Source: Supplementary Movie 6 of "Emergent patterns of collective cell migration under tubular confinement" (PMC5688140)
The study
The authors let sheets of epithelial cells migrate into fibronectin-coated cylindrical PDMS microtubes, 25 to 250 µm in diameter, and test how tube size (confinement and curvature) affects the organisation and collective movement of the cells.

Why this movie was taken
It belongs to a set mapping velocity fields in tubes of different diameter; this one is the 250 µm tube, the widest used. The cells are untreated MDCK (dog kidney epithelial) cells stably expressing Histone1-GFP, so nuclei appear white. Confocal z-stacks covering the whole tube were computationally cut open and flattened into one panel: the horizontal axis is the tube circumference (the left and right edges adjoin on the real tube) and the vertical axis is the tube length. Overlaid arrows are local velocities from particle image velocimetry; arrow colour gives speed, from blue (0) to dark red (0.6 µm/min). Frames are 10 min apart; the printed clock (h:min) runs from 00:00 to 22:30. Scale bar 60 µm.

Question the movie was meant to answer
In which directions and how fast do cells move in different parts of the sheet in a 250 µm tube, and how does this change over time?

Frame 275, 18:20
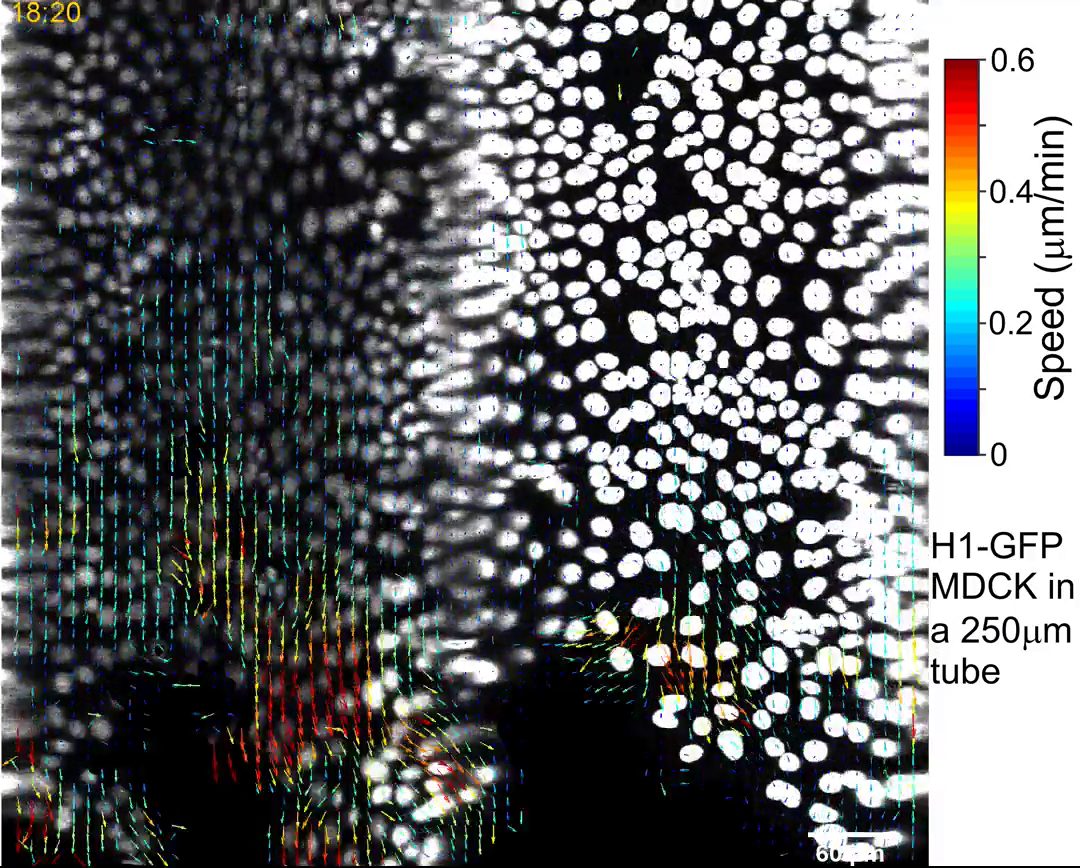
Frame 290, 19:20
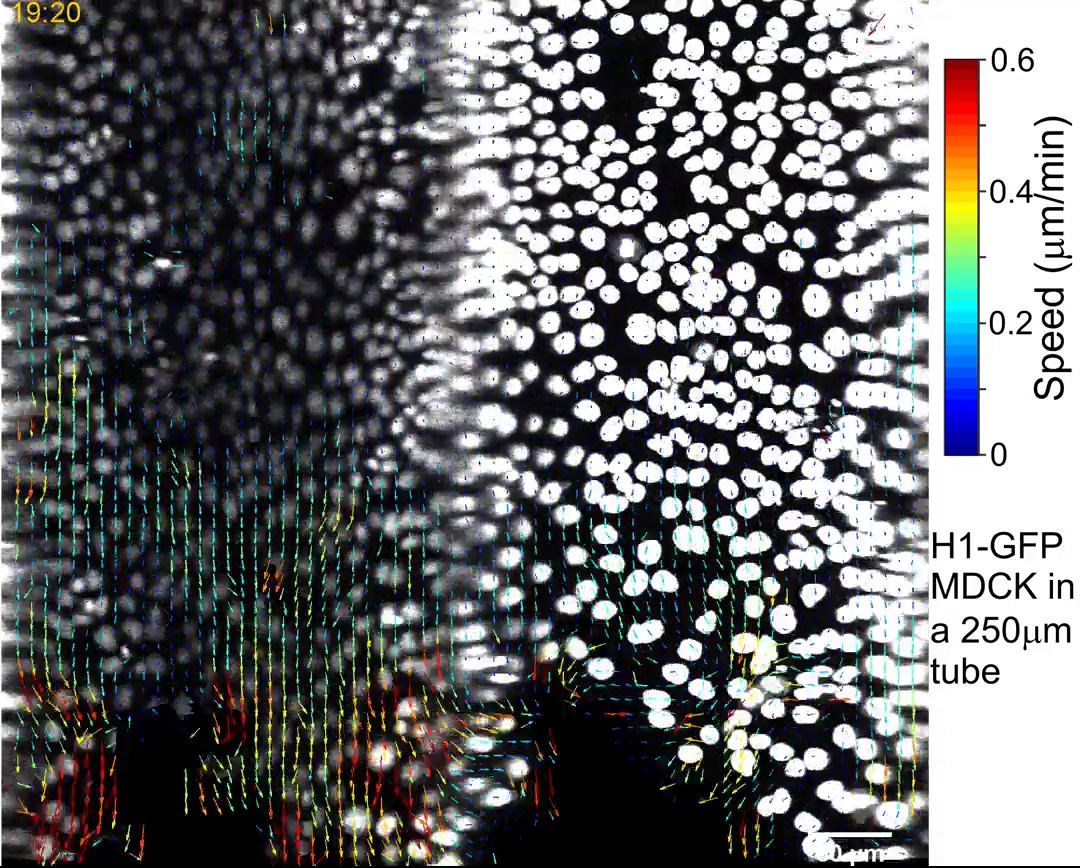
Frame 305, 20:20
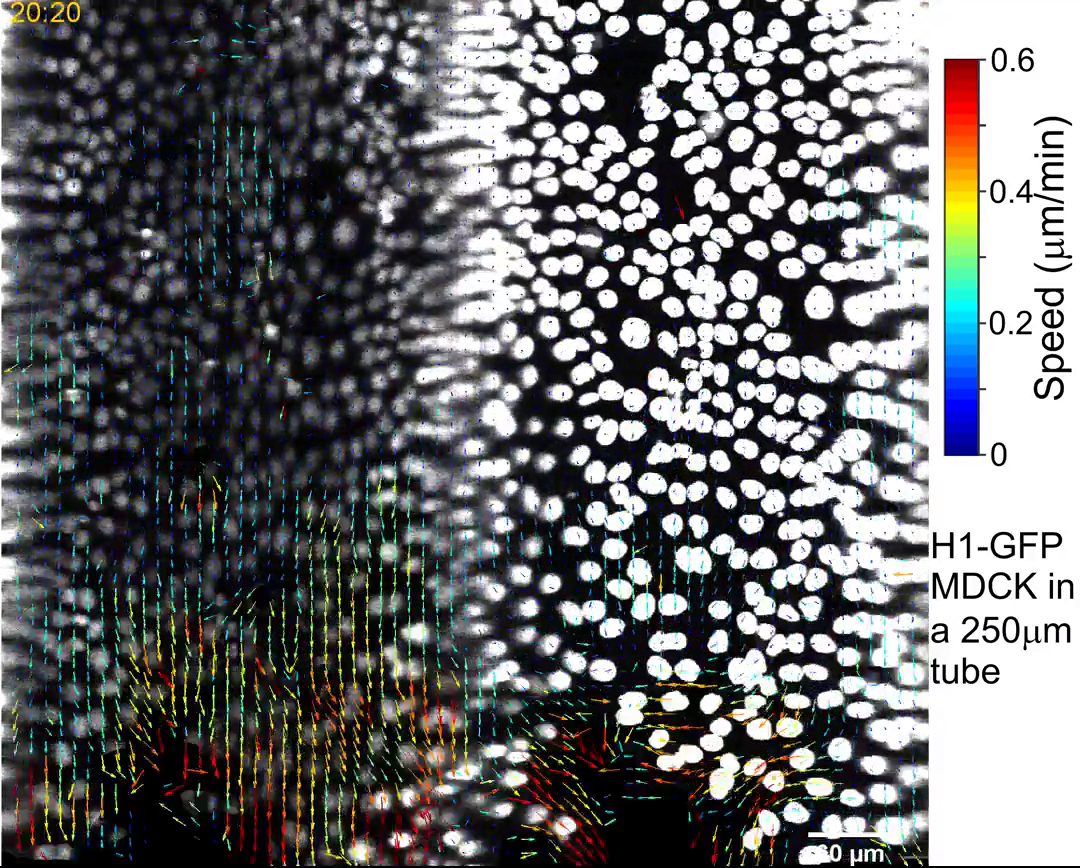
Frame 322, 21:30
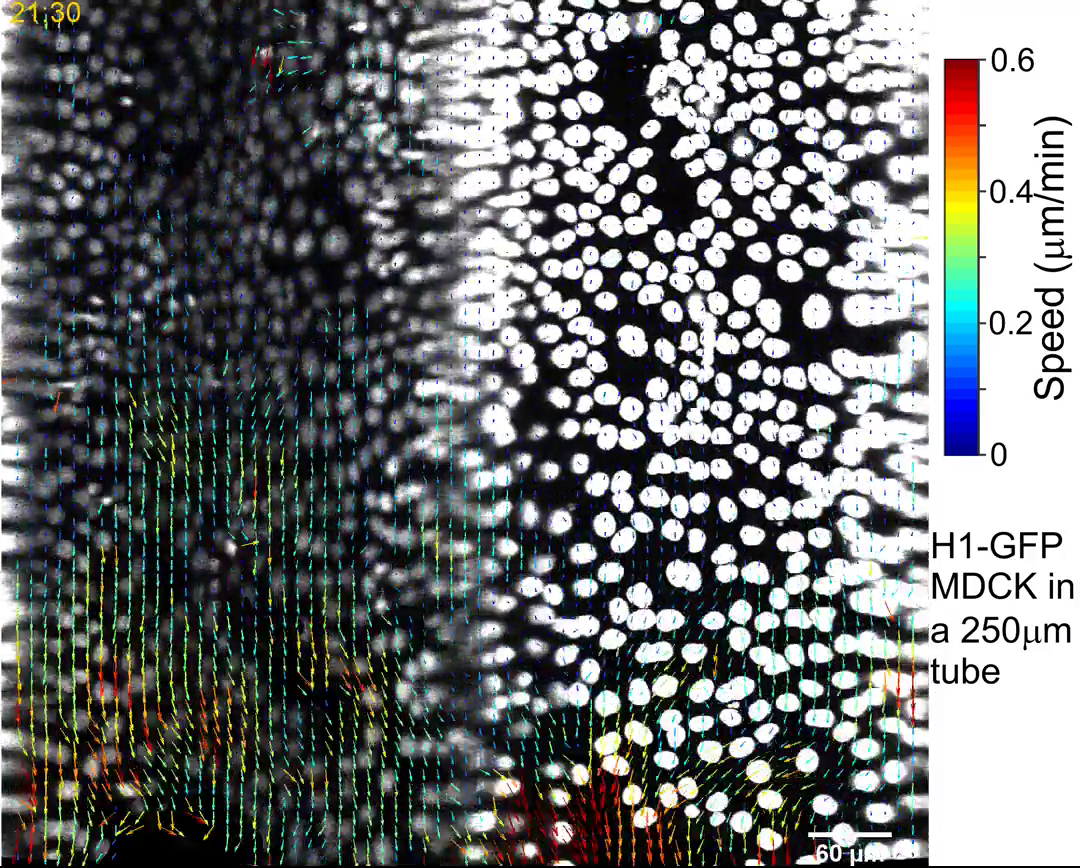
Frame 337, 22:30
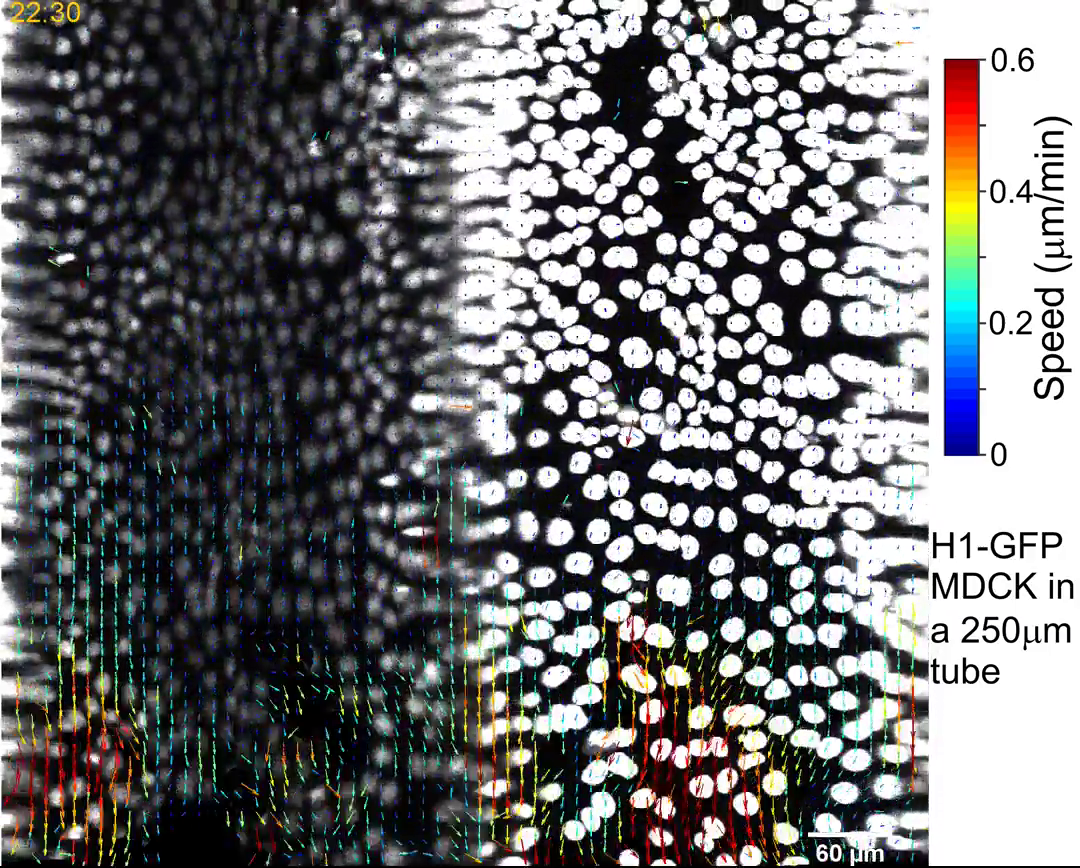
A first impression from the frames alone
An axial single file of small, touching nuclei persists in the crowded lobe. Seen: an irregular clump of small, overlapping nuclei lies on the lobe midline at about 18:30. By 20:30-22:30 it reads as a beaded file running along the tube, with larger, rounder nuclei on both sides, and it hardly shifts for about 2 h. Earlier clumps of small nuclei occur in the same sector (about 08:10 and 14:40-16:00), but continuity is not proven. Neither the notes nor the background explains it. Inference: it could be a clone from repeated divisions along one axis, a ridge where flows toward the bay and toward the seam compress the sheet, nuclei stacked as a second layer, or cells aligned on a groove in the PDMS wall. A compression ridge or local stratification inside a curved monolayer would be worth knowing.

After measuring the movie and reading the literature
Short row of small nuclei, probably chance
In the crowded back of one cell sheet, four or five small nuclei of mixed origin line up along the tube for about two hours, but rows that last as long occur at other angles in the same sheet, so no special structure is needed to explain this one.

What could not be tested comes first: the flattened movie has no depth, lineage was followed only by eye, and there is one row in one movie.

Behind the advancing front of the 250 µm tube the sheet is dense and slow. From about 20:10 to the end, four or five small objects sit one behind another at x about 706 over some 52 µm. Most are 180-260 px in area against neighbour medians of 296-374 px. The row moves down the tube with the tissue beside it. A strict axial chain is detected there in 7 of 9 late steps.

The row is less remarkable than it looks. Across twelve directions, its late chain length (3.53 on average) lies within the range of the others, 2.4 to 3.73, and three chains at other angles last as long or longer. Nor is it a structure that survived from the 18:30 clump. Followed step by step, one of its four final members is a daughter of a cell that split at 19:30, whose sister went elsewhere. One was already present in a neighbouring row, one came from a hazy pair that joined at 21:10, and one is untraced.

Some measurements speak against pure chance. Axial chains lengthen late in the movie (2.55 to 3.53). Of five axial chains this is the only one that lasts, and two of the three other persistent chains occupied the same spot earlier. Nuclei in this column are smaller than in the flanks in 11 of 12 early height bins. Hence the place favours small, touching nuclei, whatever sets the angle. An imaging or unrolling effect at the lower pole may contribute, although a rough test in the 100 µm movie found no dip at its sharpest column.

A clone does not fit one daughter among four members. Convergent flow is not seen at the row from 18:10 on, and the sheet stretches axially there; earlier compression is untested. A groove predicts axial lines throughout, while the earlier chains ran obliquely. Stacking is neither shown nor excluded.

The paper reports divisions, density and a one-cell-thick lining at 250 µm, and no row in the parts I read. MDCK cells dividing and reinserting between confined neighbours is established. I conclude that this is most likely an ordinary, temporary alignment in a crowded, dividing patch (about 72%). Its cause is inferred, and the claim extends to this row only. A radial section of the original stack would decide the stacking question.

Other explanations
Column effect of unrolling or imaging at the lower pole (about 8% as main cause; contributor likely). For: smaller nuclei in 11 of 12 bins early, with different cells, near the middle of the sharp sector. Against: in Movie 5 the sharpest column, x 243-270, shows no dip (276 px at x 248-275; neighbours 272 and 199, a check, coarse segmentation); the early deficit is far below the late 33%.
Local stacking or second layer (about 8%). For: haze at (697,278) 17:20-18:30 and at the top of the row 21:10-21:40. Against: 250 µm sheets are one cell thick in the fixed section. Not testable without depth.
Compression ridge (about 5%). Against: at y=360 in k110-136 median vx is -0.1 to -0.2 px per step on the left and +0.1 on the right, so no convergence, and vy rises downstream from about 0.1 to 2.2 px per step, stretching. For: at y=420 vx is -0.2 left and only turns positive at the far right, so the zero line is not fixed at the row. Earlier compression untested.
Wall groove or coating line (about 4%). For: chains recur near x 705, y 346-373 while cells move past, and the column deficit recurs. Against: the earlier chains are at 60 and 150 degrees, not axial, and a groove would act over the whole length. No wall image to test it.
Clone by repeated axial division (about 3%). Against: 1 daughter among 4 members, with its sister outside.

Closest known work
Nearest opened: PMC4696517 (passages): MDCK cells round up against or escape confinement to divide, and daughters return between neighbours. Same: division and reinsertion in tight surroundings. Different: micropillars, no rows. PMC5688140 (opened): same experiment, divisions disturb local flow; no row. Abstract only: PMC6398478 (MDCK in alginate tubes detach from the wall), PMC7498264 (dense, quiescent cores of expanding epithelia). Four searches returned no title or opening on axial nuclear files in MDCK tubes. Left as new: only the description of this single row, which carries no established mechanism.

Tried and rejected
Two early segmentations merged nuclei and are not used for the row; the third was checked by overlay. Clone, ridge and fixed-column effect were tested. Added after review: persistence of chains at twelve angles, the Movie 5 column test and a clock check, which corrected my late times by 10 min.

